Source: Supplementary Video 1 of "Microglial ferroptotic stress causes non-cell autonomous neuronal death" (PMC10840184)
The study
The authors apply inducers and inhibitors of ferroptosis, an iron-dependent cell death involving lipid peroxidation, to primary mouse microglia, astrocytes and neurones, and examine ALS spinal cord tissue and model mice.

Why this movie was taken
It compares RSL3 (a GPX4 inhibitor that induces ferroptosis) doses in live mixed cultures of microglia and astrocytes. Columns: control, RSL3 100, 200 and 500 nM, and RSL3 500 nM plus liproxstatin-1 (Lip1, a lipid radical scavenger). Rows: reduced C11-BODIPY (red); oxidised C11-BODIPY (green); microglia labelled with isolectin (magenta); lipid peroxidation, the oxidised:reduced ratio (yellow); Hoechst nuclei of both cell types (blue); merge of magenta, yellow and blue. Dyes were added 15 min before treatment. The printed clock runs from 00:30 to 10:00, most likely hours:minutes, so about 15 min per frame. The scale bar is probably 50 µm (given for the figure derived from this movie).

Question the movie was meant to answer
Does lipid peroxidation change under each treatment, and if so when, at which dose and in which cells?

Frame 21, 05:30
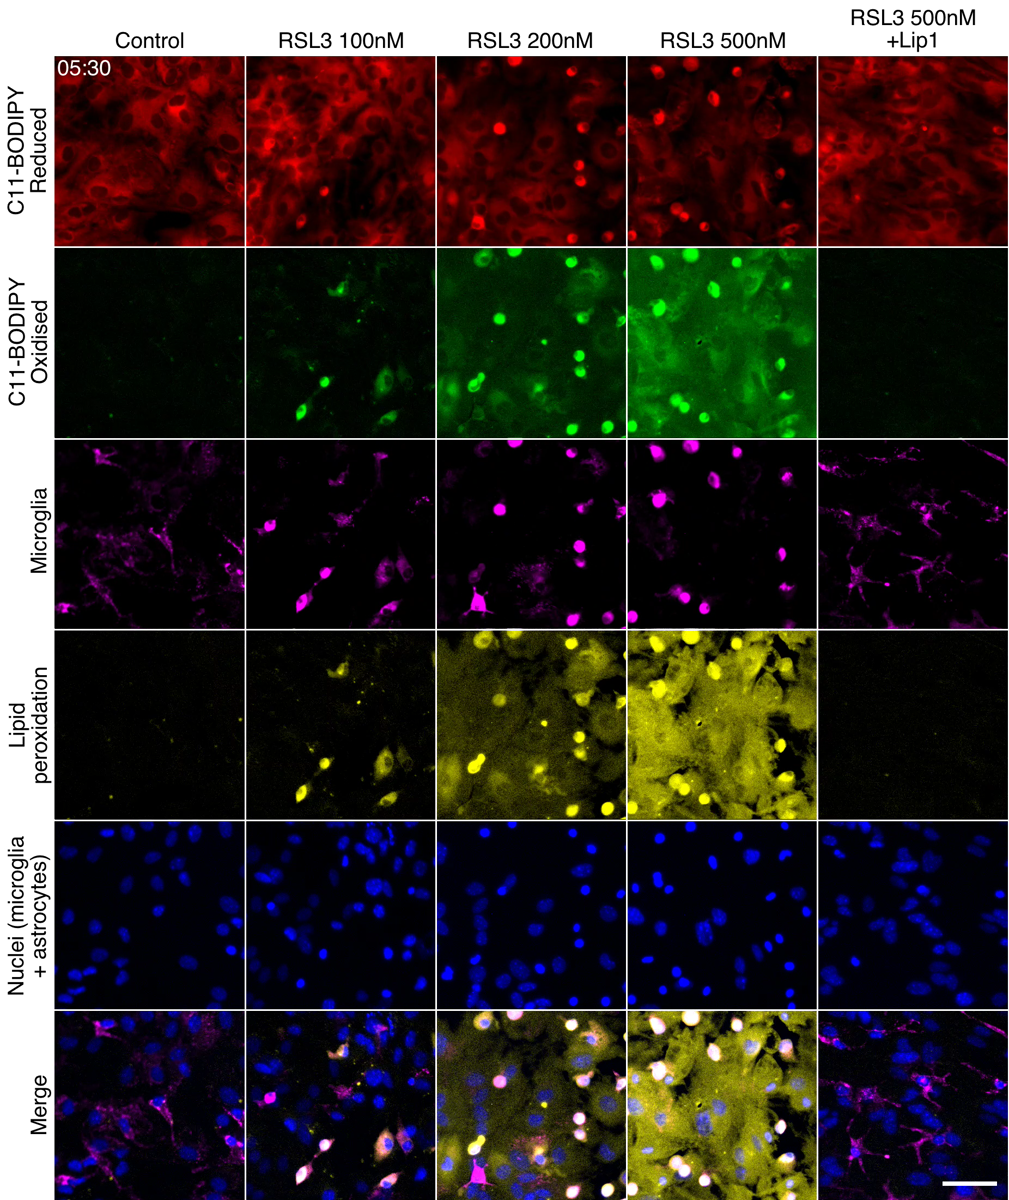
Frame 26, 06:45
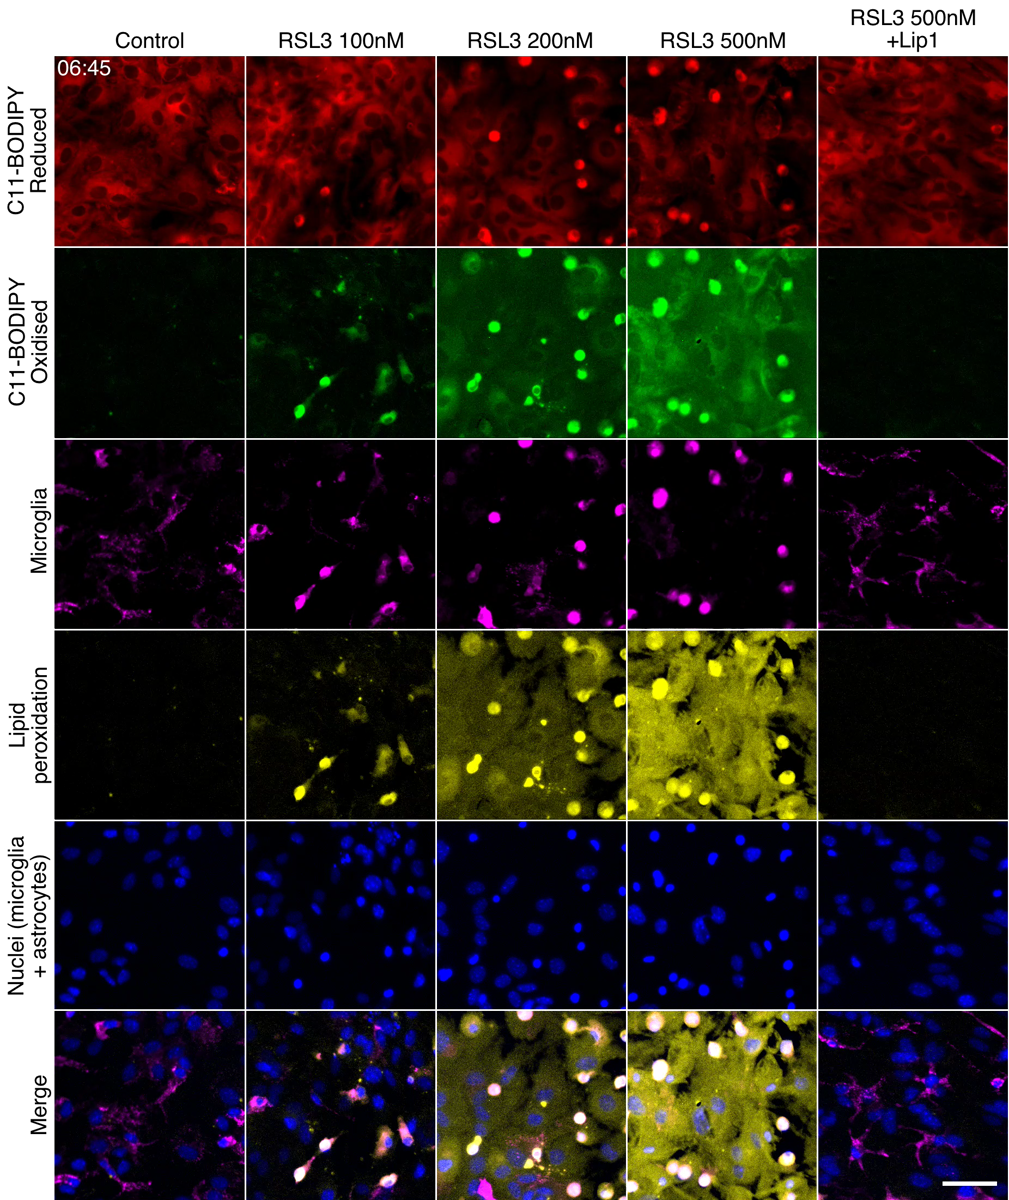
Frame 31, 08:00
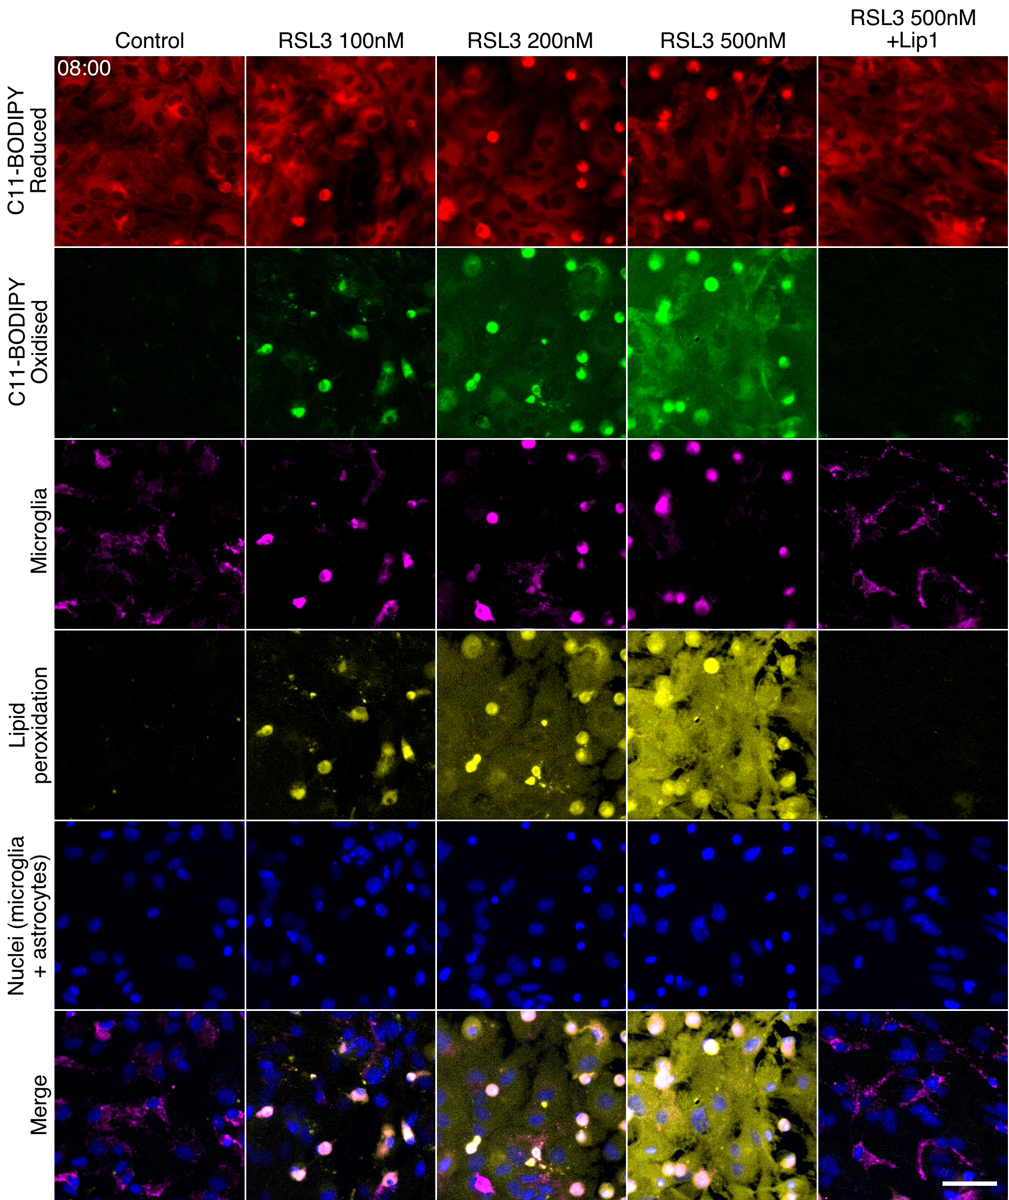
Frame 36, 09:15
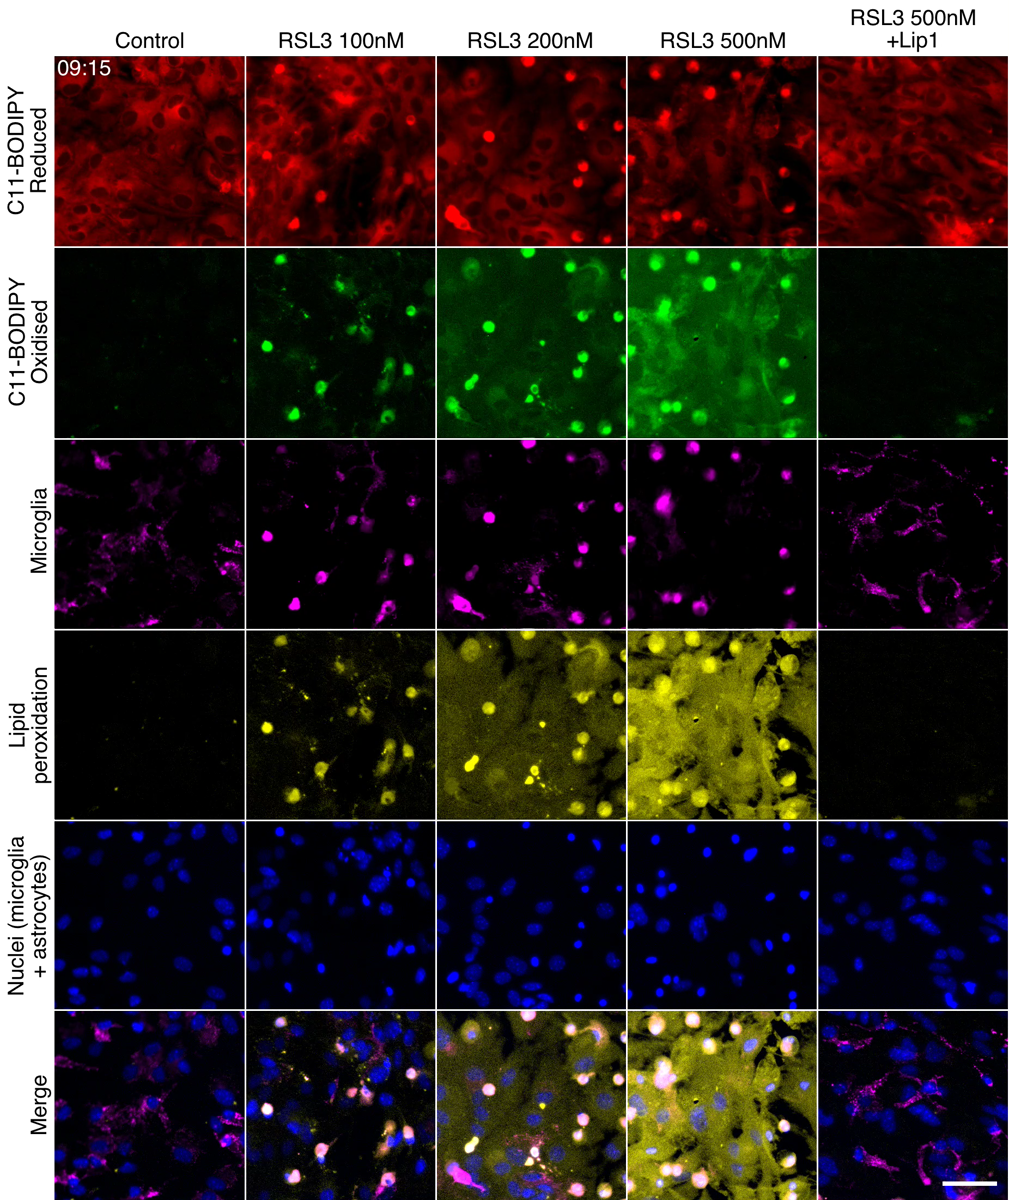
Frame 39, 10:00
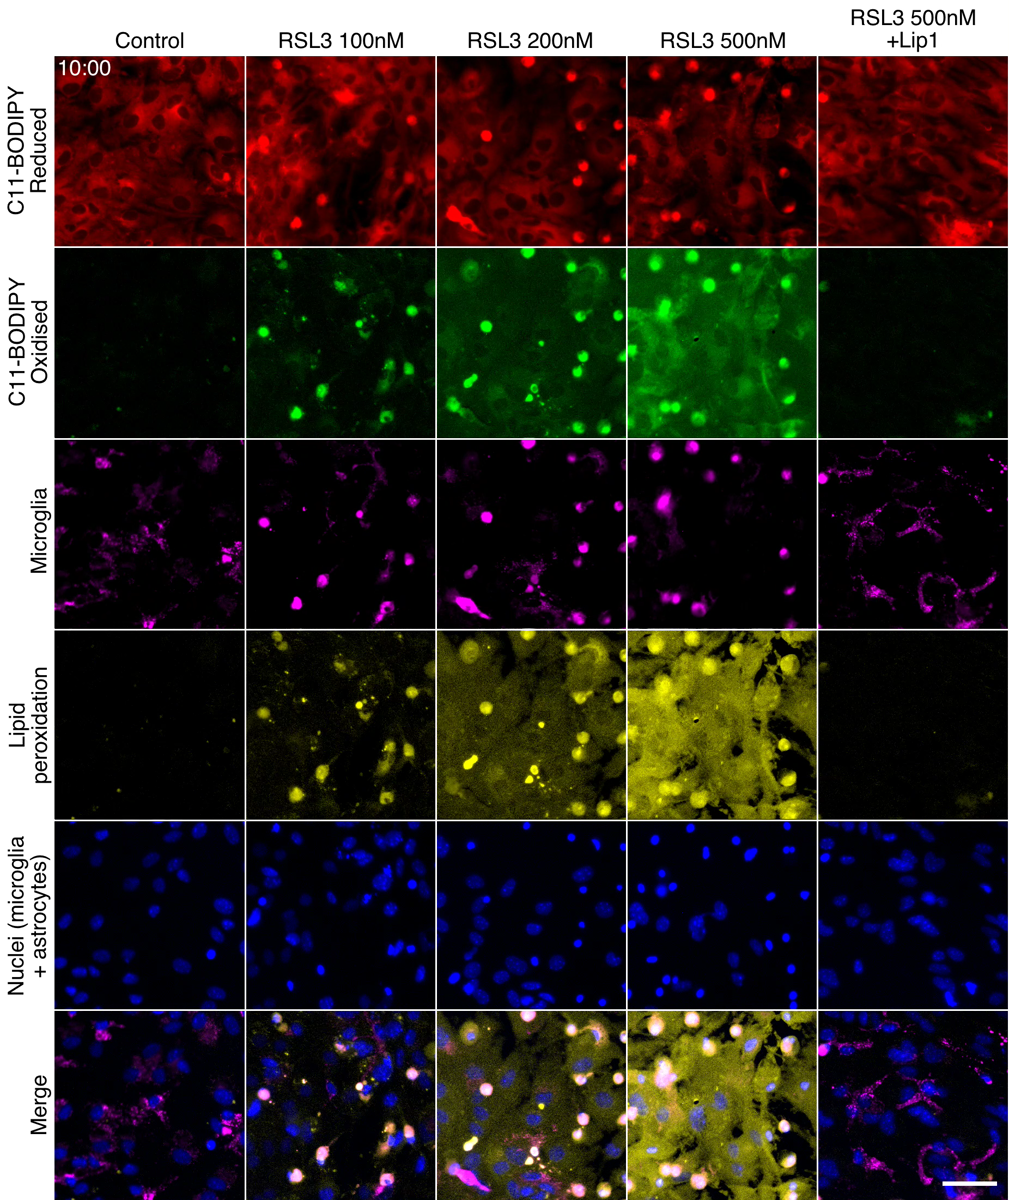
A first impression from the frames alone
Astrocytes at 200 nM appear to settle at an intermediate peroxidation level instead of running away later. Seen: the 200 nM layer rises to a diffuse level well below 500 nM and stays near it for hours with pale, uncondensed nuclei, while the 500 nM layer sits on its own higher plateau. The 100 nM layer remains lower still. Inference: if dose only set a delay, the lower-dose layers should eventually catch up. Separate plateaus suggest that radical production and residual defence reach a balance, so astrocytes may live in sustained sublethal peroxidation. Probe depletion, turnover or bleaching could produce a false plateau.

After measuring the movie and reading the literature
Astrocyte lipid damage levels off by dose
In one field of mouse glia per dose, the oxidised-lipid signal around astrocytes at a medium drug dose levels off at about half the high-dose level for hours, but much of it is diffuse haze, and a flat reading from a dye that does not readily revert cannot show whether damage is still going on.

RSL3 disables GPX4, the enzyme that removes lipid peroxides. The decisive tests of what a plateau means, fresh dye or liproxstatin added late, cannot be run on this movie; what follows concerns one field per dose.

If dose only set a delay, 200 nM astrocytes should come to resemble those at 500 nM. Within ten hours they do not. I tracked large, isolectin-poor nuclei and measured oxidised dye around each. At 200 nM all 16 cells followed to the end had stopped rising after 6.5 h (slope at most +0.5 per hour; five fell faster than 1.4 per hour), at a median level of 44. At 500 nM the 15 cells had a median of 89. The ranges overlap in three cells. At 100 nM, 9 of 11 were still rising. The layer outside microglia agrees: 39.7 against 79.3, with 3.1 in control and 5.7 with liproxstatin. The 200 nM layer flattens at about 6.5 h, later than the reader said.

Survival differs too: 1 of 16 nuclei condensed at 200 nM and 7 of 15 at 500 nM. But 8 of 15 at 500 nM did not condense and still hold a high level, which weakens my first view that this plateau is merely a dying layer.

Much of the level is haze: areas nearly empty of reduced dye read 30 where dye-rich cells read 45. Subtracting it leaves a cell-shaped signal of 18 at 200 nM and 58 at 500 nM; the former still creeps up by 0.36 per hour. Glow from labelled microglia explains little.

A flat reading from a dye that does not readily revert most simply means that net oxidation has slowed. Reduced dye is present and rising during the plateaus while oxidised dye is flat or falling. That favours a finite phase of oxidation whose size depends on dose, at about 50%. The reader's balance of production and repair remains possible at 25%, because loss of oxidised dye, hinted at by the fading control, could hide continuing oxidation.

No other movie has 200 and 500 nM in mixed glia. The source paper already reports most of this: a supplementary plot from this movie, known to me by legend only, is described as showing dose-dependent extent and rate in 2-3 mixed cultures; Figure 2j shows the intermediate layer; astrocytes survive 300 nM, with LD50 496 nM. Figure 6 has only an endpoint. Tolerated lipid peroxidation has precedents in other cells. What is left is the per-cell plateau in one field, a modest addition.

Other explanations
1. First reader's balance: continuous production and repair in living astrocytes, about 25% (raised after tracking). For: 15 of 16 nuclei uncondensed at 200 nM; 8 of 15 uncondensed at 500 nM hold a separate high level; oxidised dye may be lost and replaced. Against: reduced dye rises without green rising; no direct test.
2. Diffuse oxidised dye (medium or out-of-focus light) makes most of the plateau, about 20% as the main cause; a contribution is likely. For: dye-poor pixels read two thirds of dye-rich ones at 200 nM; the plotted cell traces at 200 nM wobble together. Against: cell-shaped excess is dose-graded. Halo from labelled microglia is not the main source: at 200 nM green falls only from 42 to 35 from beside microglia to far away, and at 500 nM hardly changes.
3. Delay only, 200 nM later catching up: under 5% within the movie; not tested beyond 10 h. The cell-shaped excess would need over 100 h at its late rate. 100 nM is still rising in 9 of 11 cells, so delay is not excluded at that dose.
4. Probe exhaustion or clipping: unlikely, reduced probe remains. Bleaching balanced by oxidation: not excluded.

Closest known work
PMC10840184 (opened; the source) is nearest: same movie, dose-dependent extent and rate plotted for mixed cultures, astrocytes survive 300 nM. What is left over: an astrocyte-layer and per-cell measurement of separate plateaus; the balance claim is untested.
PMC11852782 (opened in passages): HCMV-infected fibroblasts, raised C11 signal without ferroptosis, tolerance threshold discussed. Differs: viral, no RSL3 dose plateau.
PMC9296510 (opened in passages): human macrophages, RSL3 raises C11 signal 2-fold at 6 h, with Nrf2/ferroportin defence. Differs: other cell, endpoint, concentration-dependent viability loss.
PMC13059718 (not opened, search abstract only): live imaging of ROS and ferroptosis sensitivity; no match established.

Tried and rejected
Rejected as main cause of the plateau: clipping, repeated frames, exhaustion of reduced probe, halo from microglia (an earlier run, a check, was truncated). My earlier view that the 500 nM plateau is simply a damaged layer: narrowed, since 8 of 15 tracked astrocytes there did not condense. My bulk nuclear median at 500 nM (151 to 84 px) mixed in isolectin-poor microglia; per-cell tracking replaces it. Red-texture self-correlation did not separate control from 500 nM, so it gives no viability test. Layer-median noise not shared between 200 and 500 nM (r=0.07), though shared for cell-shaped excess (r=0.50). Supplement image not displayable. Searches gave no direct match.

